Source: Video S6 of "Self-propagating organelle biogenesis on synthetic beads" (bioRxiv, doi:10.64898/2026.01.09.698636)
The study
The authors inject 1 µm streptavidin beads coated with nanobodies into living syncytial Drosophila embryos, so that the beads capture chosen tagged centrosome proteins, and film how the beads behave next to the embryo's own centrosomes during the rapid nuclear cycles. A magnet holds beads near the cortex.

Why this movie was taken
It is part of the basic description of beads that capture Sas-6 and Ana2. Anti-GFP-nanobody beads were injected into an embryo expressing Sas-6-GFP and Ana2-GFP (both green) and Jupiter-mCherry, a microtubule marker (magenta). One bead is marked with a black asterisk; white arrowheads, when present, mark an endogenous centrosome. Single merged panel, spinning-disk confocal. The related figure covers nuclear cycles 10 to 12. The clock (min:s) runs from 00:00, about 20-30 min after injection, to 25:00; 51 frames, so about 30 s apart. Scale bar 5 µm.

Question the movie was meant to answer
What happens to the green and magenta signals at and around the beads over successive nuclear cycles, and how does this compare with the endogenous centrosomes?

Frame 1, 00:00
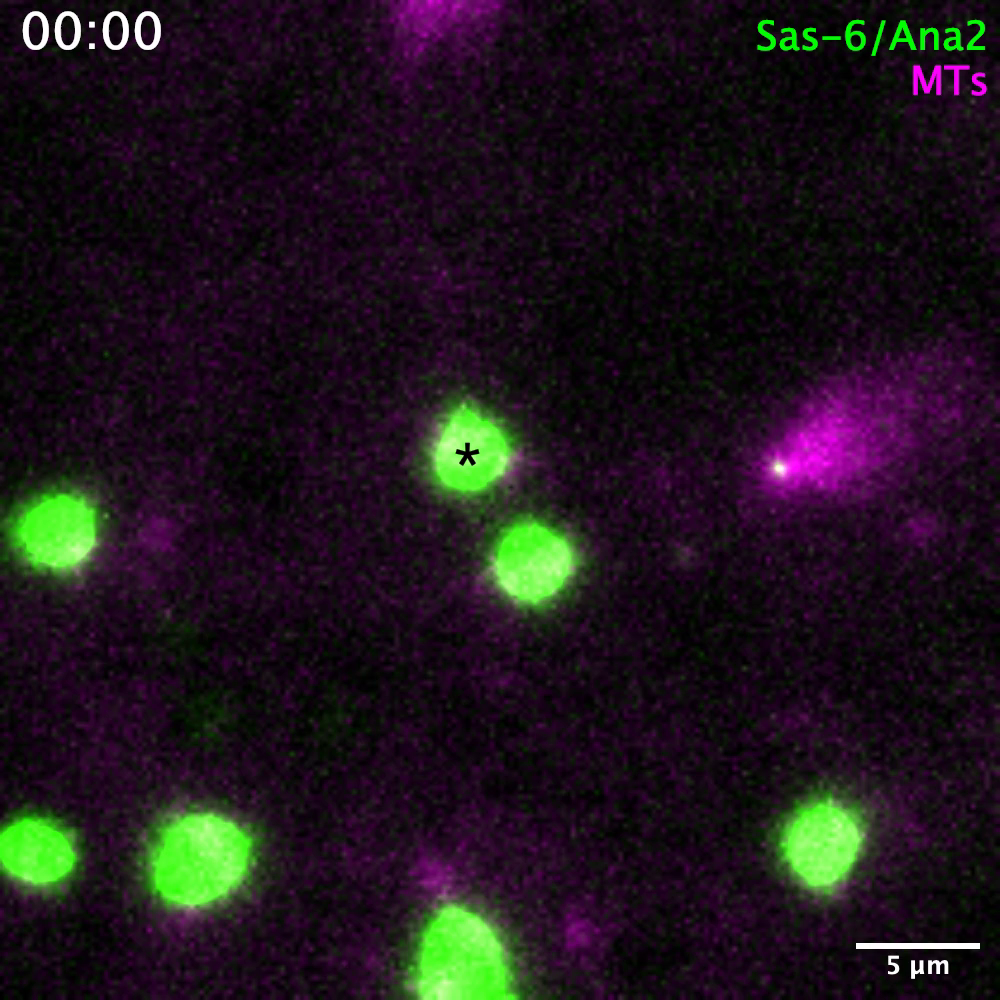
The early fly embryo is a syncytium: its nuclei share one cytoplasm and divide nearly in synchrony every 8-20 minutes, each spindle organised by a pair of centrosomes. At a centrosome's core sit centrioles, whose ninefold cartwheel is built from Sas-6 and Ana2. In normal duplication, Plk4 and Asl on the mother centriole direct these two proteins to a single site. Mother centrioles also recruit pericentriolar material, including Spd-2 and Cnn, which concentrates γ-tubulin and nucleates microtubules; in these embryos it builds up through S phase and peaks just before mitosis [PMC10898259]. The beads put Sas-6 and Ana2 on an artificial surface, testing whether gathering cartwheel proteins is enough to start any of this activity.

The beads have already captured much Sas-6/Ana2-GFP during the 20-30 minutes since injection, far outshining the endogenous centriole; their apparent width of about 3 µm probably reflects saturation and blur around a 1 µm bead. The nearby endogenous centrosome is a tiny Sas-6/Ana2 point at the tip of a dense, Jupiter-labelled microtubule cone, probably half of a mitotic spindle tilting out of focus. The beads, in the same cytoplasm, carry at most faint Jupiter signal at their edges and no clear aster. Because the embryo is in mitosis, this weak activity may belong to the cell-cycle stage rather than to the beads.

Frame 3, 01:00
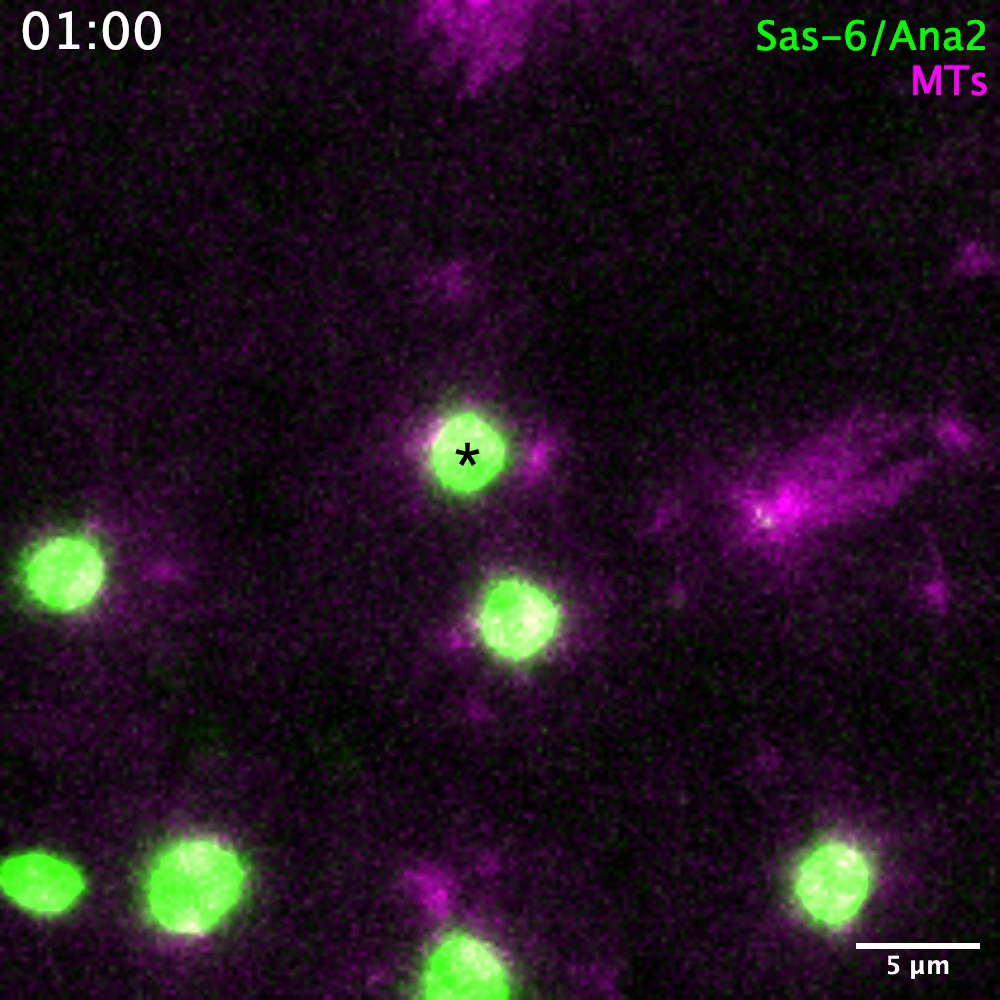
The embryo appears to be moving from metaphase into anaphase or telophase. The nearby spindle half looks longer, looser and more fibrous, and Jupiter-labelled microtubules now splay outward around its pole. As Cdk1 activity falls at mitotic exit, astral microtubules typically lengthen, which fits this change. The single Sas-6/Ana2 point at that pole now looks like two closely spaced points, probably mother and daughter centrioles separating as they disengage, though a tilt into the focal plane could also reveal a pair that was already there.

Jupiter signal also rises around several beads, mostly between 00:30 and 01:00, with small patches beside the marked bead and paler rims on others. The beads may be starting to nucleate or capture microtubules, but none shows a clear radial aster. Similar patches appear away from any visible bead, so cytoplasm-wide microtubule growth, or asters just out of focus, could account for part of the rise.

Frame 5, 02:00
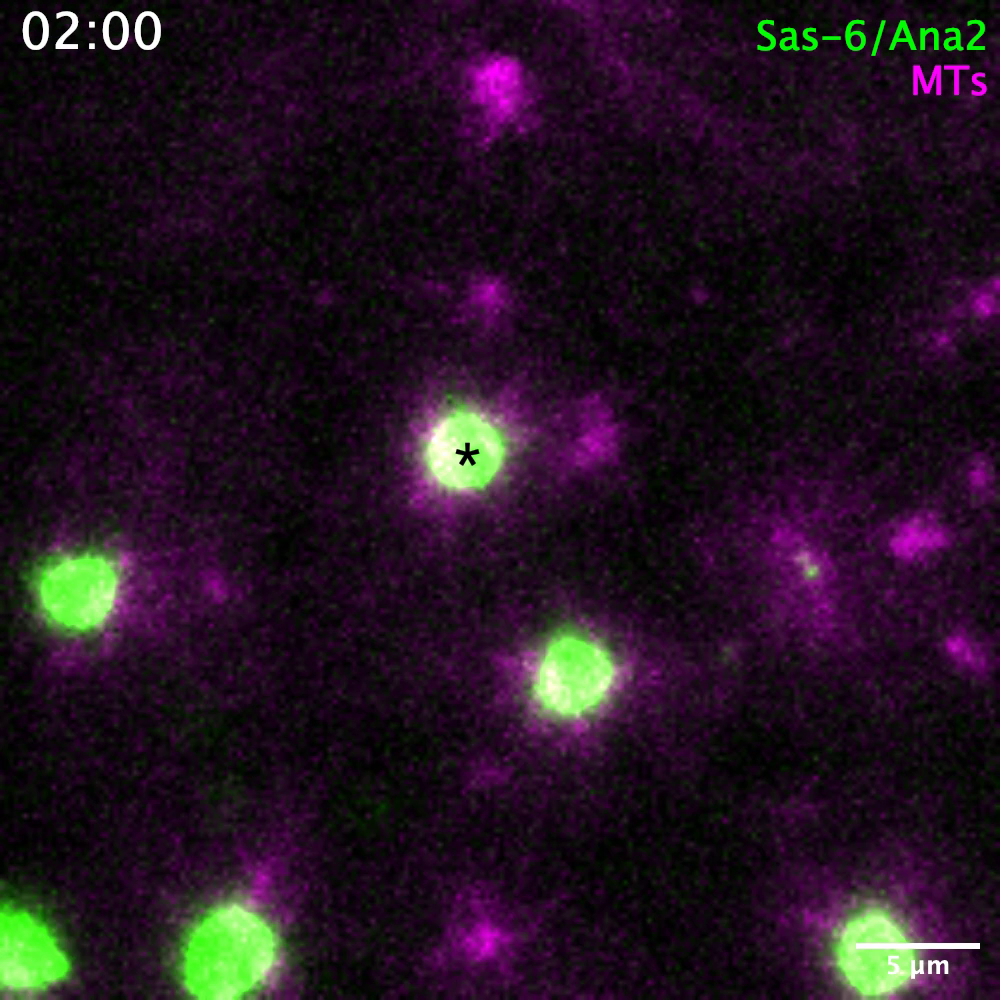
The nucleus beside the beads appears to have finished mitosis. Its Jupiter-labelled half-spindle has come apart by 01:30, leaving a loose, dim aster around the centrosome, as expected when falling Cdk1 activity ends spindle assembly. Two Sas-6/Ana2 points remain resolved there through 02:00, strengthening the case for a real, separating centriole pair. The compact Jupiter clumps nearby, which lack Sas-6/Ana2, are probably midzone or midbody remnants.

The marked bead and several others now hold a fuzzier, more continuous Jupiter halo. This fits weak microtubule nucleation or capture at their surfaces, perhaps through recruited pericentriolar material, which is not labelled here. The bright patch beside the marked bead moves steadily outward, from about 2.9 µm from the bead's centre at 01:00 to 5.3 µm at 02:00. It may be microtubule-organising material leaving the bead, although no Sas-6/Ana2 is seen in it and a passing structure is not excluded.

Relative to the marked bead, the other beads and the endogenous centrosome move in broadly the same direction, so either cytoplasmic flow or the marked bead's own movement explains most of their displacement. The departing patch does not follow their path, so drift alone does not explain its motion.

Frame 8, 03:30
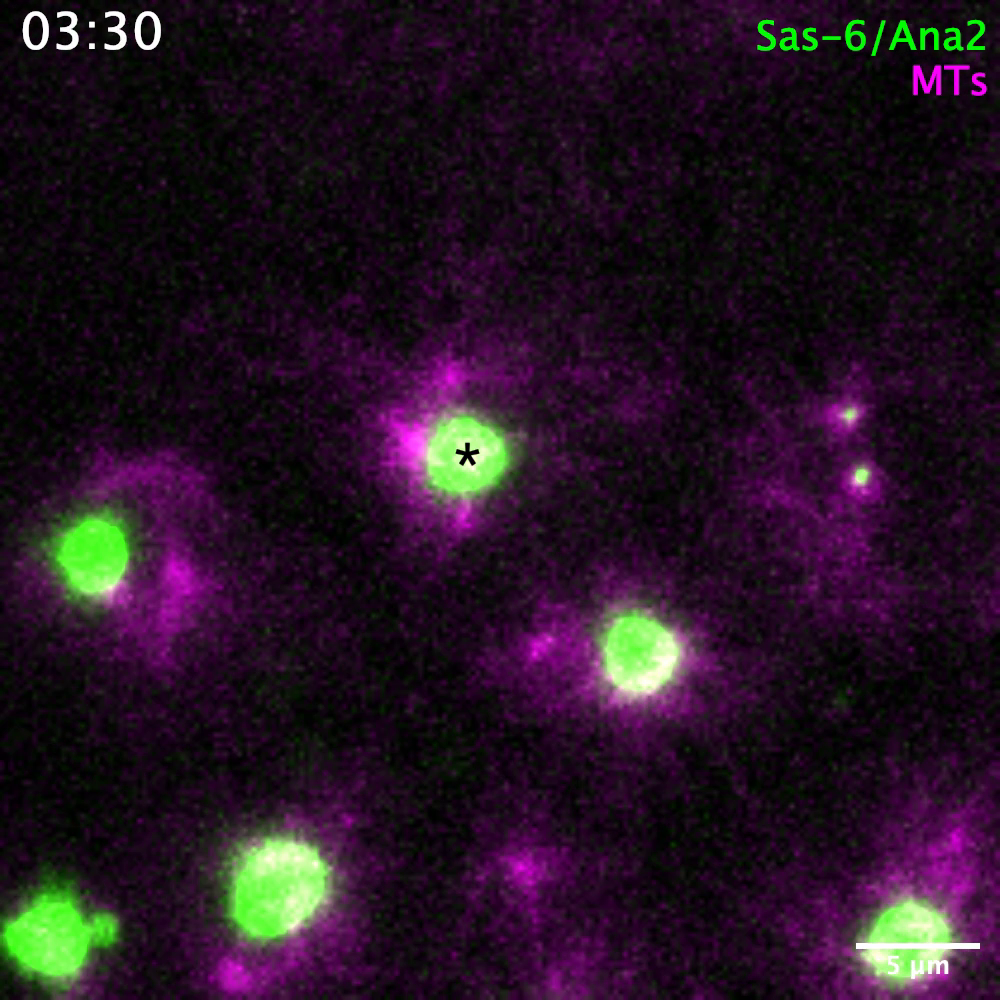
The embryo has entered the next early interphase, and its endogenous centrosome has split in two. The Sas-6/Ana2 points stay about 0.8 µm apart until 02:30, then reach roughly 2.5 µm by 03:30, which settles that they are a separating pair. Each now carries its own small Jupiter focus, as expected once the former daughter centriole has matured enough to recruit pericentriolar material. Motors and microtubules probably drive them apart. Most Sas-6/Ana2-free clumps seen at 02:00 have faded or left the plane, consistent with dismantled midzone remnants.

The beads associate with more Jupiter, but unevenly. The marked bead gains a bright patch on one side, the bead to its left is flanked by a curved band set off from its surface, and the next bead's patch goes from touching to about 2 µm away. Locally nucleated microtubules, shed organising material or a passing neighbouring structure could each explain this. No bead has visibly split like the centrosome.

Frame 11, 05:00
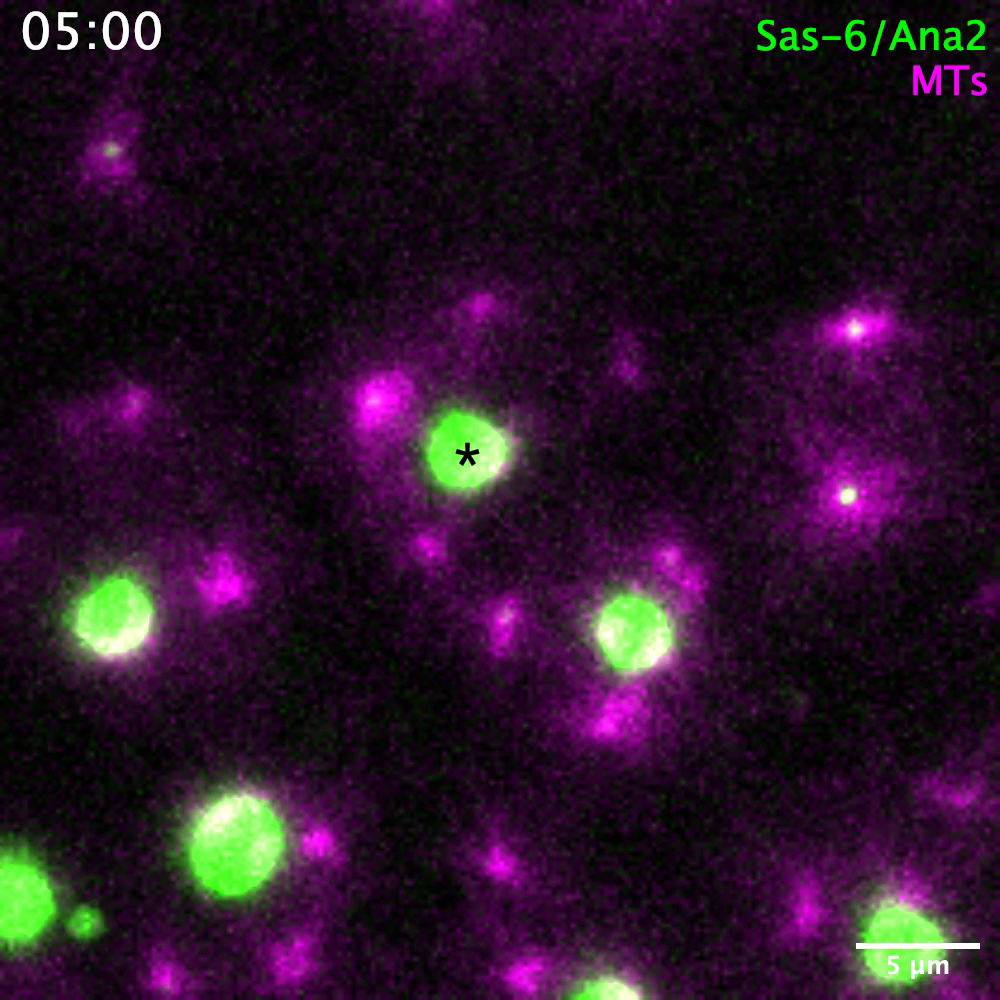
Several beads now release compact microtubule-organising foci, much as the centrosome's two halves move apart. Around the marked bead, three Jupiter patches that lay on or near its surface tighten and move outward in different directions; the brightest goes from about 2 to 4.2 µm from the bead's centre. On the next bead, to its lower right, two patches appear at the surface by 04:00; by 05:00 the lower one has pulled away and the upper one, on the side facing the nucleus, has resolved into two foci just over 3 µm from the bead's centre. Divergent motion rules against simple flow and makes passing structures unlikely.

The beads probably recruit pericentriolar material, and microtubule forces pull pieces off. The departing foci are more than shed material, because some already contain Sas-6/Ana2: the brightest has a small core from 04:00, and by 05:00 so do a focus between the two beads and, faintly, one of the new upper pair. Whether these cores are centrioles is open. A small Sas-6/Ana2 body that separates from the lower-left bead carries no evident Jupiter.

The endogenous centrosomes separate steadily from 2.5 to nearly 7 µm while their Jupiter signal strengthens, consistent with migration around the nucleus as microtubule nucleation rises.

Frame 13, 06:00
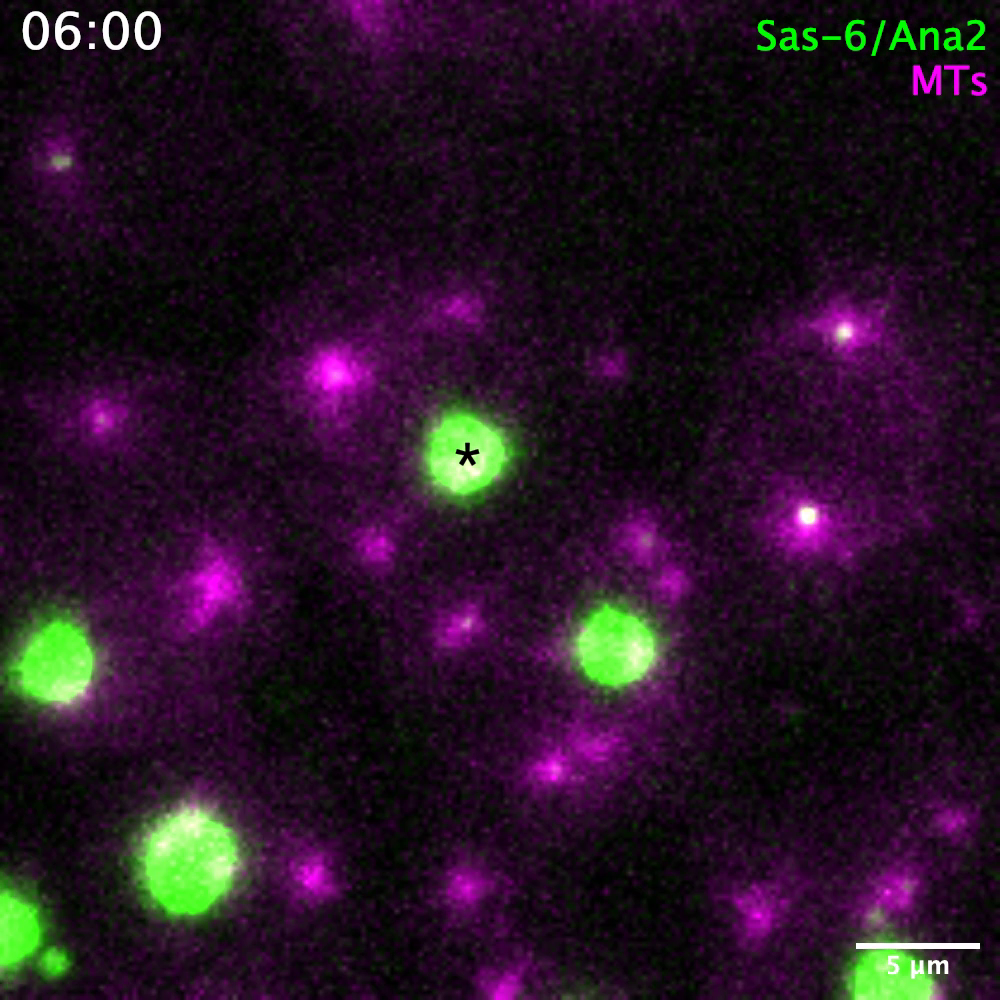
The beads keep shedding microtubule-organising foci, and those foci increasingly resemble small centrosomes. The brightest focus from the marked bead moves steadily from about 4.2 to 6.2 µm away, while another from the same bead has stalled near 6 µm. The bead to its lower right loses a broad Jupiter patch that resolves into two foci by 06:00. As the foci leave, Jupiter at several bead surfaces thins, and the marked bead's halo has almost gone, suggesting that much of the organising material departs with them, although microtubule nucleation could also be falling.

The Sas-6/Ana2 cores first seen by 05:00 persist and become clearer, in the brightest focus, in one below the marked bead and in one of the two above the lower-right bead. This favours organised, possibly centriole-like bodies over pericentriolar fragments alone, but light microscopy cannot show a cartwheel or centriole, and captured protein pulled from the bead could look similar.

The endogenous pair moves only from about 6.8 to 7.5 µm apart, so its separation is slowing, probably as the centrosomes approach opposite sides of the nucleus. Their Sas-6/Ana2 points remain brighter than those in the foci.

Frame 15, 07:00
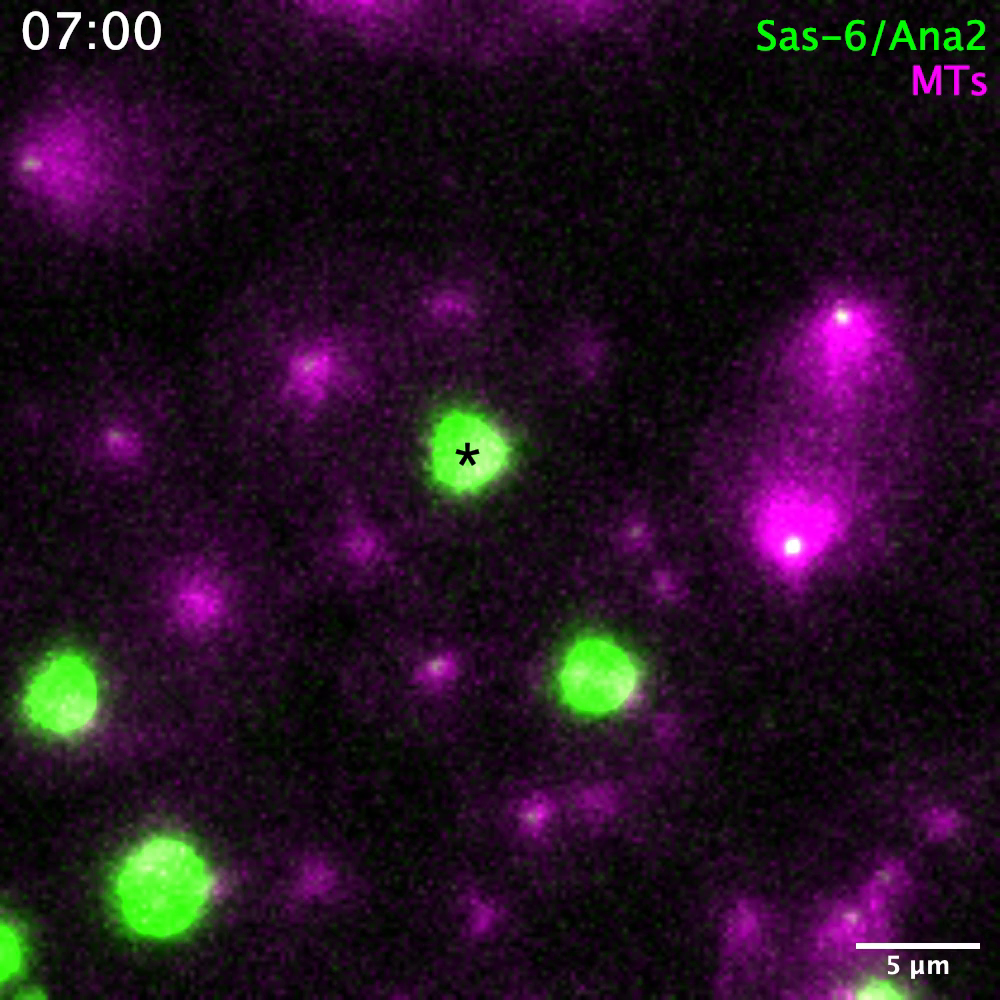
The embryo re-enters mitosis, and the endogenous centrosomes and the bead-derived foci now look different. Between 06:30 and 07:00 Jupiter rises sharply at both endogenous poles, and microtubule cones extend into the nuclear region between them, probably as rising Cdk1 activity permeabilises the nuclear envelope and a spindle forms. Another centrosome, far from the marked bead, gains a broad Jupiter cloud at about the same time, consistent with near-synchronous entry. The pair spreads from 7.5 to about 9.5 µm, so the slowing I noted at 06:00 was only temporary.

Most detached foci instead dim, although a cluster beside the lowest bead brightens. This need not mark a defect: in these embryos even normal centrosomes lose pericentriolar material and their own microtubules as high Cdk1 activity opens mitosis [PMC10898259], a drop that the spindle forming beside chromatin would mask. Competition for tubulin or defocus could contribute. Sas-6/Ana2 centres are clearer in several foci, including the brightest one from the marked bead, now about 7 µm away. That strengthens the case for centriole-like bodies, though fading Jupiter may partly unmask them. Jupiter around the beads also stays low.

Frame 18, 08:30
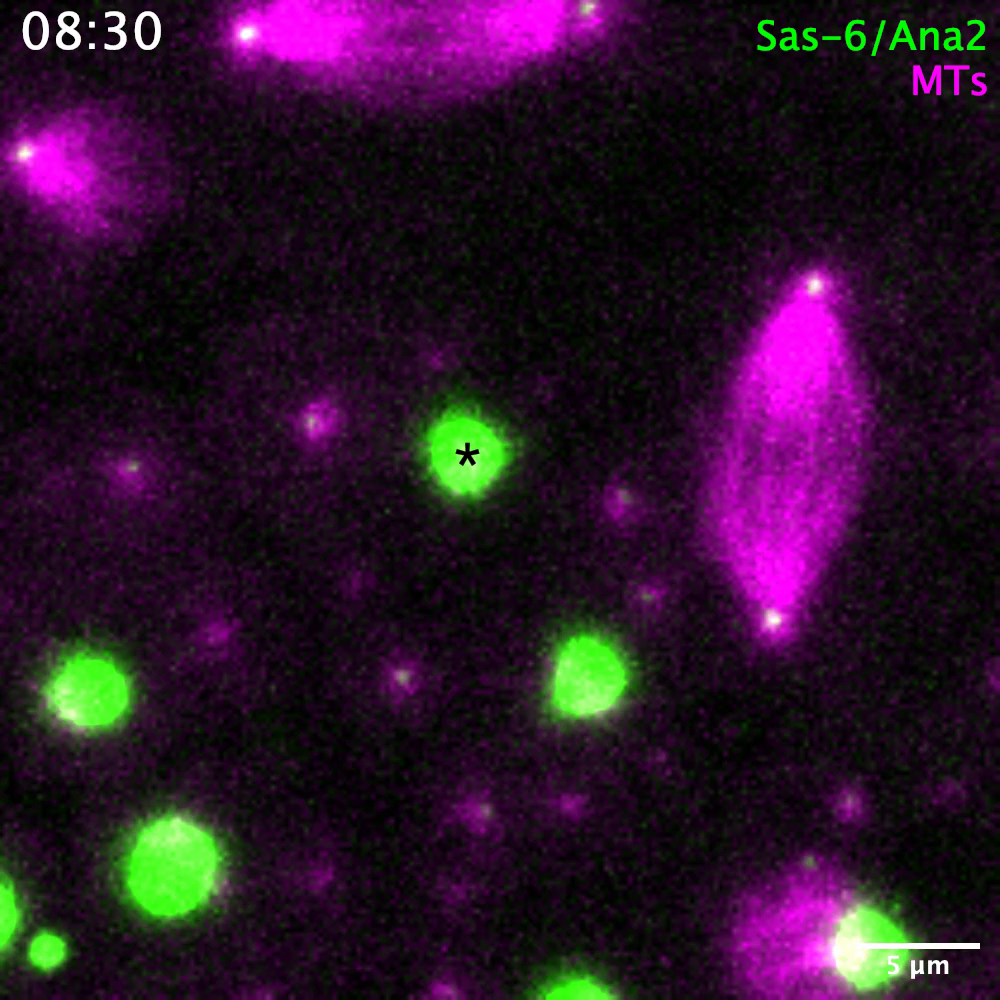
The embryo has assembled mitotic spindles. Between the endogenous poles, Jupiter-labelled microtubules now form a continuous fusiform array with a fainter centre, probably where chromosomes sit, and the poles spread from about 9.5 to 13.6 µm. This looks like metaphase, with no clear anaphase. A second bipolar spindle nearby matures in parallel, as near-synchrony predicts.

Most detached foci remain outside spindles. Their Jupiter stays low or fades further, but several keep small Sas-6/Ana2 points, including the brightest from the marked bead, whose outward travel has stopped (about 7 to 6 µm away). Persistent cores with weak microtubules suggest durable centriole-like bodies. They build no spindle, probably because they have no chromatin beside them, but their low Jupiter alone does not show weakness, since normal centrosomes also organise fewer microtubules of their own at this stage [PMC10898259].

The lowest bead is the exception. The patches beside it, brightening at 07:00, merge by 08:30 into a broad Jupiter cloud abutting the bead, with a Sas-6/Ana2 point at the cloud's edge. Nearby chromatin may stabilise microtubules there; whether the bead acts as a pole or merely overlaps a tilted spindle is unclear.

